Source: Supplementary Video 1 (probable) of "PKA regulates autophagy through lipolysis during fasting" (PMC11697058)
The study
The authors fast Caenorhabditis elegans for short (4 h) or long (8 h) periods and study how fat breakdown, the kinases PKA and AMPK, and autophagy are related. They also test how treatment with the AMPK activator berberine during short fasting affects behaviour and lifespan.

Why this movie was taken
It most likely belongs to the bending assay, in which worms are suspended in M9 buffer and their body movements analysed. This is the untreated comparison for worms given berberine or the mitochondrial uncoupler FCCP. One worm, labelled "Control", is shown in a single panel without fluorescent markers; it appears dark on a pale background. The fine stripes look like a recording artefact. Strain, feeding state of this worm, frame interval, playback speed and scale are not stated; worms were generally used as young adults.

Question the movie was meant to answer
How does an untreated worm bend its body in liquid, and how often?

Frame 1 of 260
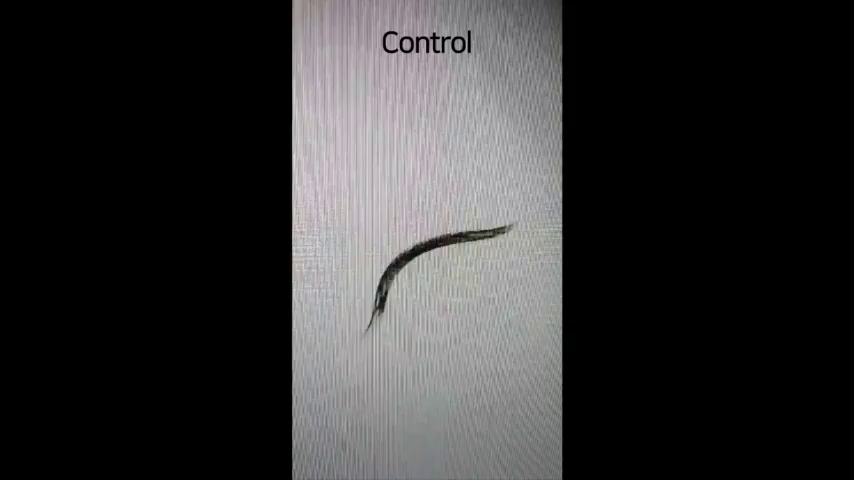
A single *C. elegans* is held here in one broad body bend, with muscle on the inner side of the curve presumably shortened and the opposite side stretched. The dark midbody fits the intestine, whose granules and fat droplets absorb and scatter light, along with the gonad. That dark tissue stops abruptly well short of the thin end, leaving a clear, tapering tip, whereas the opposite end stays grey almost to its point. The clear end is therefore probably the head, with the transparent pharynx in front of the intestine, although a clear tail beyond the anus cannot be excluded from one frame.

Bending depends on four longitudinal bands of body wall muscle, two dorsal and two ventral, pulling against a pressurised, elastic cuticle. From other work, cholinergic motor neurons excite muscle on one side while GABAergic neurons relax the other, and stretch feedback helps carry each bend along the body. In liquid, low resistance favours fast, long-wavelength C-shaped thrashing, typically one to two cycles per second in healthy young adults.

Each contraction spends ATP on myosin cycling and calcium pumping, so bending reports on neuromuscular function and energy supply together. The untreated worm sets the baseline against berberine, which activates AMPK, and FCCP, which uncouples mitochondria. The single-sided curve fits a swimming posture, but one frame cannot show whether the bend is growing, reversing or simply being held.

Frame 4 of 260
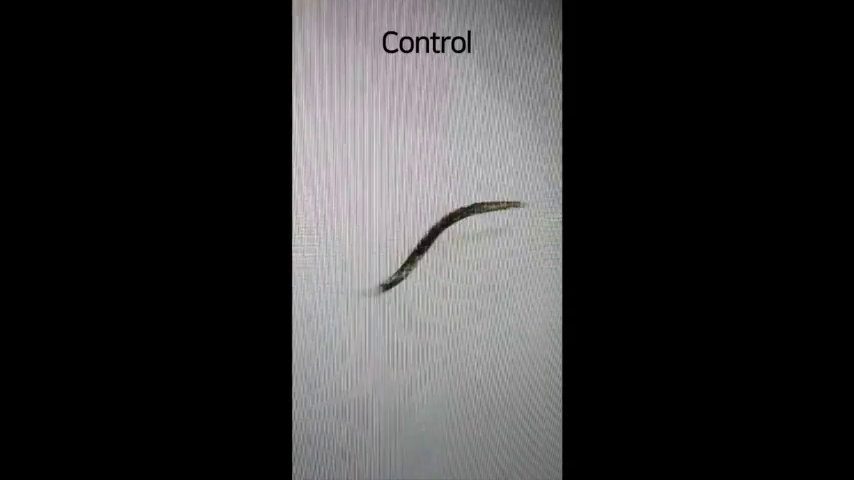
The worm switches its thin-ended half from one bend direction towards the other, answering the earlier question: this is active bending, not a held posture. The deep curve behind the thin end has straightened and the tip now curves slightly the opposite way, while the far half has become more bent in the original direction, giving a shallow S. Muscle on the formerly shortened side near the thin end is probably relaxing as its opposing band takes over, so the two halves are in different phases of the stroke.

The posture does not change at first, then jumps in a single step, so held or repeated frames hide the intermediate shapes. The new bend appears at the thin, probable head end while the older bend now lies farther back. That is the order expected in forward swimming, where bends normally travel from head to tail, but a single step cannot exclude a missed part of the cycle. Beat frequency cannot be judged yet.

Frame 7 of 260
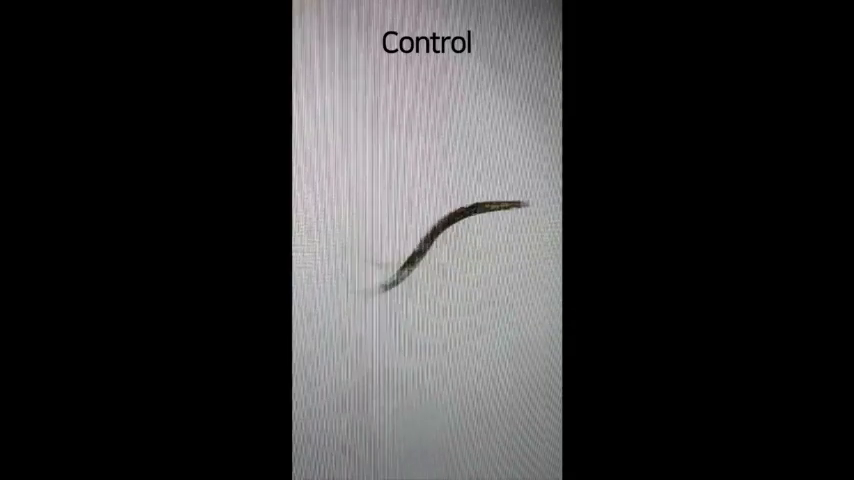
The worm's thin-ended half is starting its next movement, probably deepening the new bend that runs opposite to the one in the far half. The shallow S stays unchanged for most of the interval. Then the thin-ended half fades and a second, faint tip appears on the inner side of that new bend, while the far half stays sharp and almost still. Muscle on that inner side is probably shortening as the opposing band is inhibited and stretched, so the two halves are still out of phase.

The two tips are successive postures blended by the recording, so the pause most likely reflects repeated images, not muscle holding tension. With the far half nearly stationary, the new bend is confined to the thin, probable head end so far; whether it will travel down the body is not yet shown, and no full cycle has been seen from which to count bends.

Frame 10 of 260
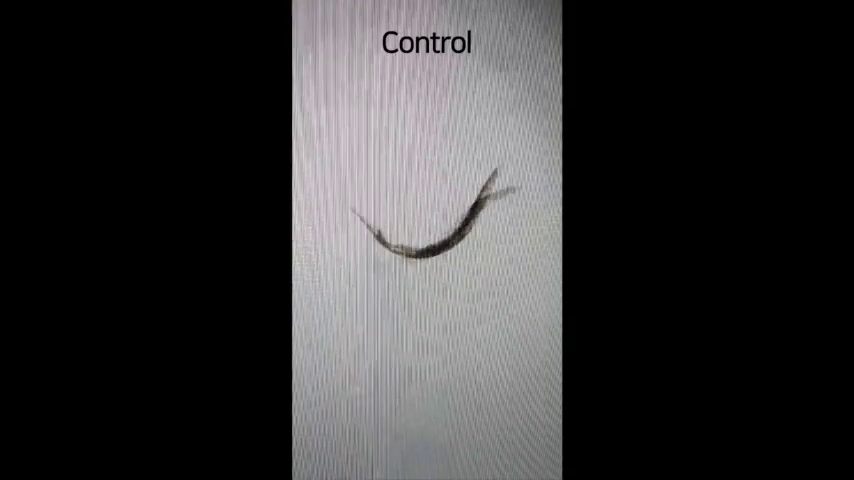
The worm completes its first visible half-stroke, replacing the curve at the start with a C-shaped bend to the opposite side. The bend deepens in the thin-ended half while the other half still holds the old curve. It then spreads through the midbody, and the far end swings over last, its two blended outlines showing that end before and after the swing. Muscle on the newly concave side has probably been recruited in sequence, with the opposing bands inhibited and stretched.

The wave therefore started at the thin, clear end, the probable head, and ran towards the other end. This is the pattern of forward swimming, which B-type motor neurons normally drive; a tail-to-head wave driven by A-type neurons would require the clear end to be the tail. The reversal took about nine frames but only four distinct postures, so held images stretch it, and without a frame interval or a full cycle it gives no reliable bending rate.

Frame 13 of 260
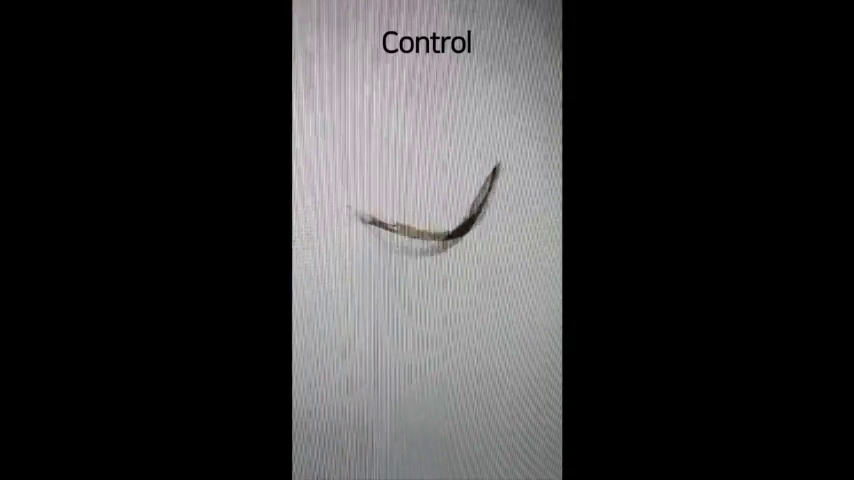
The worm finishes its C-shaped bend and at once begins to undo it from the thin end, so a second half-stroke is starting. The far end first settles fully on the new side, completing a smooth curve. The thin-ended half then straightens and its middle lifts towards the inside of the C, while the other half stays curved and the sharpest bend shifts towards that half. Muscle on the concave side of the thin-ended half is probably relaxing as the opposing bands are re-excited; the faint old curve and paler midbody are blended postures, not tissue changes.

This is the second reversal to begin at the same end, so the wave direction looks consistent, as expected if the thin, clear end is the head and the worm is swimming forward. A missed intermediate posture now explains the order less well. The worm has not yet bent back to its starting side, so a full cycle is still incomplete.

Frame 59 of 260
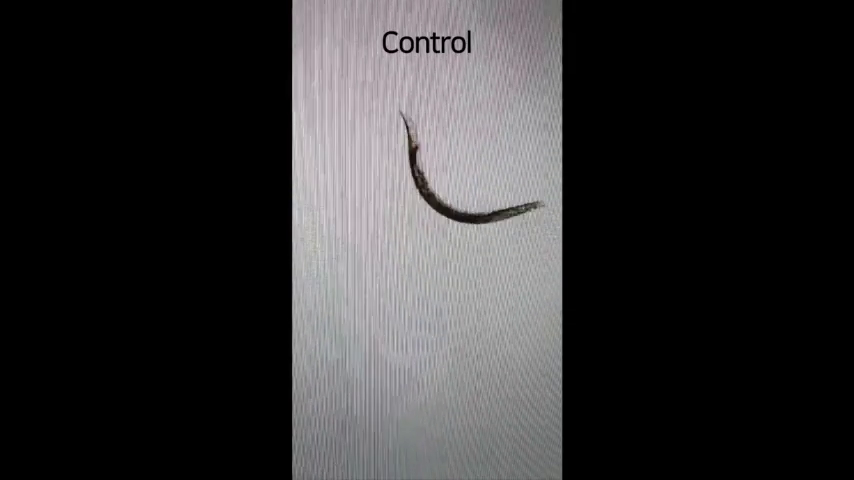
The worm is still swimming at frame 59 and has now gone through a full bend cycle. A deep C opens from the thin end, which curls to the opposite side while the far half is still bent the old way. That new bend then passes into the far half as the thin end flips back, and the C re-forms at similar depth. This fits dorsal and ventral muscle still being recruited in alternation along the body, without obvious fatigue.

Each bend again starts at the thin end. That end is clear across most of its width, with a dark edge along one body wall that makes it look like a whip, and the dark intestine stops abruptly behind it. This fits a head with its pharynx, so the worm is probably swimming forward, the usual direction in wild-type worms.

The cycle spans roughly 10–12 frames, shorter than the earlier nine-frame half-stroke implied. Repeated images leave only about six distinct postures per cycle, so this need not mean faster beating. The opposite-side bend looks about a tenth shallower, perhaps because its peak was missed.

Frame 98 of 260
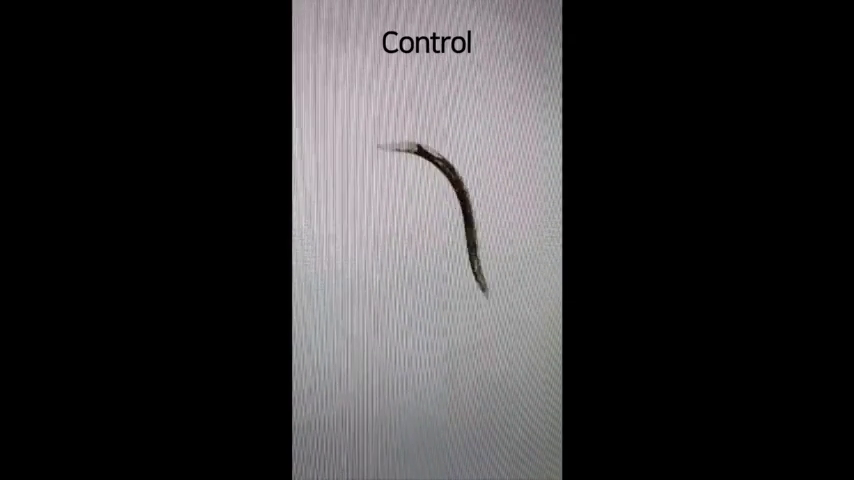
The worm keeps swimming with an undiminished rhythm: another cycle takes about 12 frames, much as before. Dorsal and ventral muscle bands probably still alternate without visible fatigue, as expected if ATP supply and calcium cycling are keeping pace. The two opposing C-bends are not equally deep: the bend to the side that was deeper around frame 59 is now about a fifth shallower than its opposite. With only about six postures per cycle, a missed peak could still produce part of that difference.

Each reversal again begins at the thin, translucent end. That end flicks to the new side while the far end still holds the old curve, then the bend passes along the body. In its sharpest view, this end is clear for roughly a fifth of the body before dark tissue starts abruptly, and the clear part is almost as wide at its base as the dark body behind it, fitting a pharynx in front of the granule-filled intestine. This is therefore probably the head, and the worm is swimming forward, with B-type motor neurons carrying the wave tailward. A clear tail beyond the anus remains possible, since no pharyngeal bulb is resolved.

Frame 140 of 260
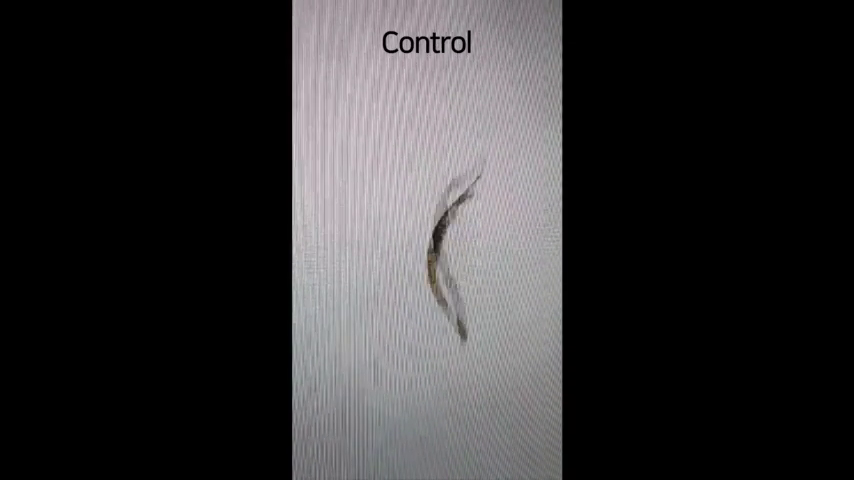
The worm keeps thrashing at an unchanged pace: a full cycle still takes about 12 frames, and both opposing C-bends remain deep. Its motor circuit and body wall muscle are therefore sustaining alternating dorsal and ventral strokes without visible fatigue, as expected if energy supply is adequate. The current pale, doubled outline is two blended postures, not a tissue change.

The clear end again straightens first, while the dark end holds the old curve, and then leads the bend to the other side. This supports a wave starting at the clear, probable pharynx-bearing head.

Between matching C-bends in this cycle, however, the whole body shifts by roughly a third of its length toward the dark end. A wave travelling that way should push the worm toward its clear end instead. Fluid flow, sinking or a moved stage probably explains the shift, so it cannot confirm forward swimming. Head and tail remain provisional, but neither affects the bend count.

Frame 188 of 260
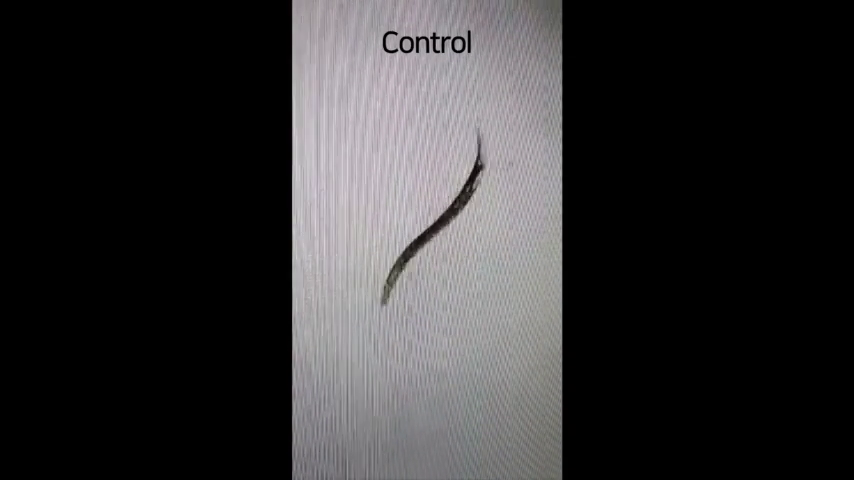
The worm is still thrashing at its established pace: matching S-postures at frames 176 and 188 again put one cycle at about 12 frames, with a deep C-bend to each side in between. Its dorsal and ventral muscle are therefore still alternating with an undiminished rhythm. The two sides remain unequal: one stroke is about a fifth shallower than the other, and shallower than the same stroke early in the movie. The opposite stroke has not weakened, which fits a shift in bending bias or in viewing angle better than general fatigue.

Each S marks the handover between strokes. The thin end has already curled to the new side while the opposite end keeps the old curve; the bend then moves into midbody before the thin end reverses again.

The thin end appears to narrow abruptly to a fine tip at frame 188, but two frames earlier both of its body walls are visible, converging around a clear interior. The abrupt step is therefore where the dark intestine stops, not where the body does, and the probable head label stands. The body shifts less than a tenth of its length over this cycle, so the larger earlier shift was probably drift or stage movement, and displacement still cannot settle direction.

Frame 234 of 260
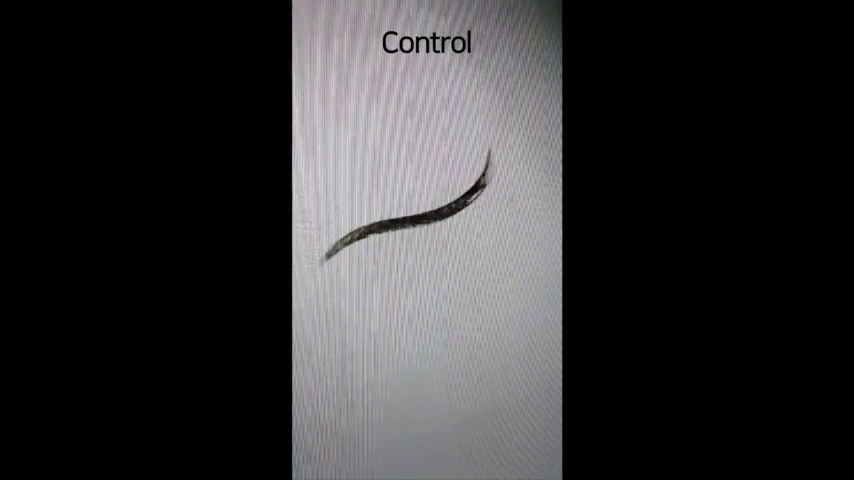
The untreated worm is still thrashing, with no visible decline in rhythm late in the movie and a deep bend still made to each side. It goes from one S-posture, through a deep C to each side, to a similar S in about 12 frames, as in earlier cycles. Its motor circuit is evidently still alternating dorsal and ventral muscle, and its energy supply probably still meets the cost of myosin cycling and calcium reuptake. Averaged over many cycles the period is nearer 11.4 frames, but without a frame interval this cannot become a true bending rate.

Each bend again starts at the thin end and moves to the opposite end: the strongest curve passes from the thin-ended half into the other half while the thin tip already curls back. The opposite end stays grey with gut almost to its narrowing tip, which fits the tail and leaves the clear end as the probable head. The body axis has kept turning the same way by about 8–9° per cycle, through steering or drift, without altering the rhythm.

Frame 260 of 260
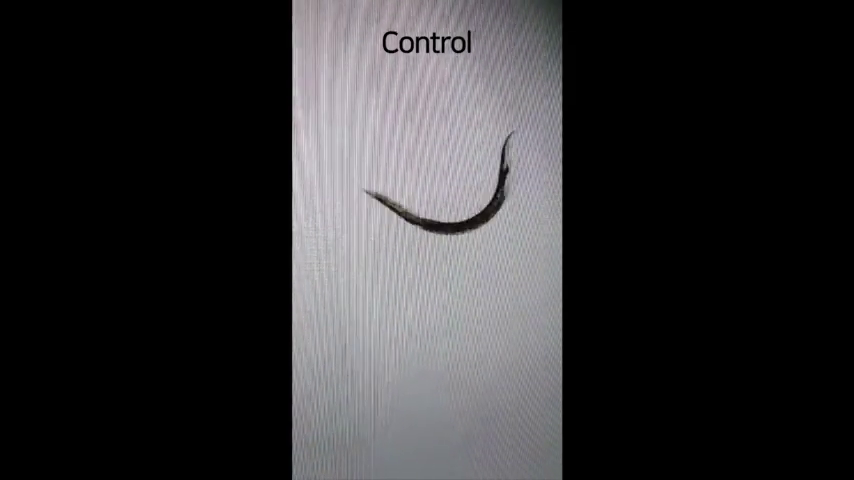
The worm ends the movie still thrashing: it goes from a deep C, through a C to the opposite side, and back to the first side in about 12 frames. Dorsal and ventral muscle bands are therefore still alternating at the established pace, and the last bend is at least as deep as the one a cycle earlier. This untreated baseline shows no visible fatigue, though the missing frame interval still prevents a true bending rate.

The thin end again leads, already curling outward while the rest of the body completes the C. At its base, a small dark lobe on the convex side marks where the dark tissue stops, and a faint, clear strip of body continues past it beside one dark wall. This is probably the front edge of the intestine showing through a transparent head. The lobe alone does not identify an anus or a whip-like tail. The wave then runs from head to tail, as in forward swimming driven by B-type motor neurons. No pharyngeal bulb is resolved, so the identification remains probable.

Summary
The worm swims by alternately shortening dorsal and ventral body wall muscle against its pressurised, elastic cuticle. From other work, cholinergic motor neurons excite one side while GABAergic neurons relax the other, and stretch feedback helps carry each bend along the body. Here the worm goes from one curve at frame 1 to the opposite C by frame 10, and then keeps cycling to the end with a mean period of about 11.4 frames (11.3–11.7 in each quarter of the movie). Every bend starts at the thin, clear end and travels to the other, with a wavelength of roughly 1.3 body lengths; a wavelength longer than the body is typical of swimming in thin fluid (PMC4277086). The clear end is probably the head: the dark intestine stops abruptly behind it at nearly full body width, while the other end stays grey with gut almost to its tip. The worm is then swimming forward, the direction wild-type worms prefer on solid medium, with bends passing from anterior to posterior (PMC5780044). The bend remains deep at frame 260, so muscle and circuit show no general fatigue, although one side's stroke became shallower; energy supply is probably adequate but was not measured.

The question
The movie answers this partly. It shows clearly how the worm bends: deep C-shapes to alternating sides (frames 10, 59 and 260), joined by S-shaped handovers (frame 188) as the probable head reverses before the tail. It shows how often only in frames: about 11.4 per full cycle, or 22 to 23 cycles overall. If playback were real time at 25–30 frames per second, that would be about 2.2–2.6 cycles per second, but neither condition is stated. Repeated and blended images leave about six distinct postures per cycle, enough to follow the rhythm and wave direction but limiting single-cycle depth and timing. One worm cannot set a population baseline or show a berberine or FCCP effect.

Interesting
1. Bends lead from the clear end in every cycle. This fits forward swimming driven by B-type motor neurons. Undersampling could invert the direction only if the true beat were almost five times faster, which is unlikely; reversed playback or a clear tail cannot be fully excluded. Confidence in the head label is moderate. Faster imaging with a pharyngeal marker would test it.

2. A small dark lobe where the gut stops, and a pale patch just behind it, stay on the same side of the body from early to late in the movie, inside the C at frame 59 and outside it at frame 260. The worm therefore probably did not roll, and its two strokes can be told apart. The stroke towards the lobe side became about a fifth shallower (roughly 95° of bend in the first six cycles, 77° in the last twelve), while the opposite stroke went from about 82° to 92°. This looks like a shift in bending bias more than fatigue, though tilt out of the viewing plane could contribute. The lobe is probably the front of the intestine; which side is ventral is unknown. Locating the vulva at higher magnification would settle it.

3. The body axis turns by about 175° between frames 12 and 240, always the same way, while the cycle length holds. The bending bias changed sides partway without reversing the turn, so bias alone does not explain it; flow or stage movement may have turned the worm. Confidence is low on cause. Tracking the worm with suspended beads would separate these.

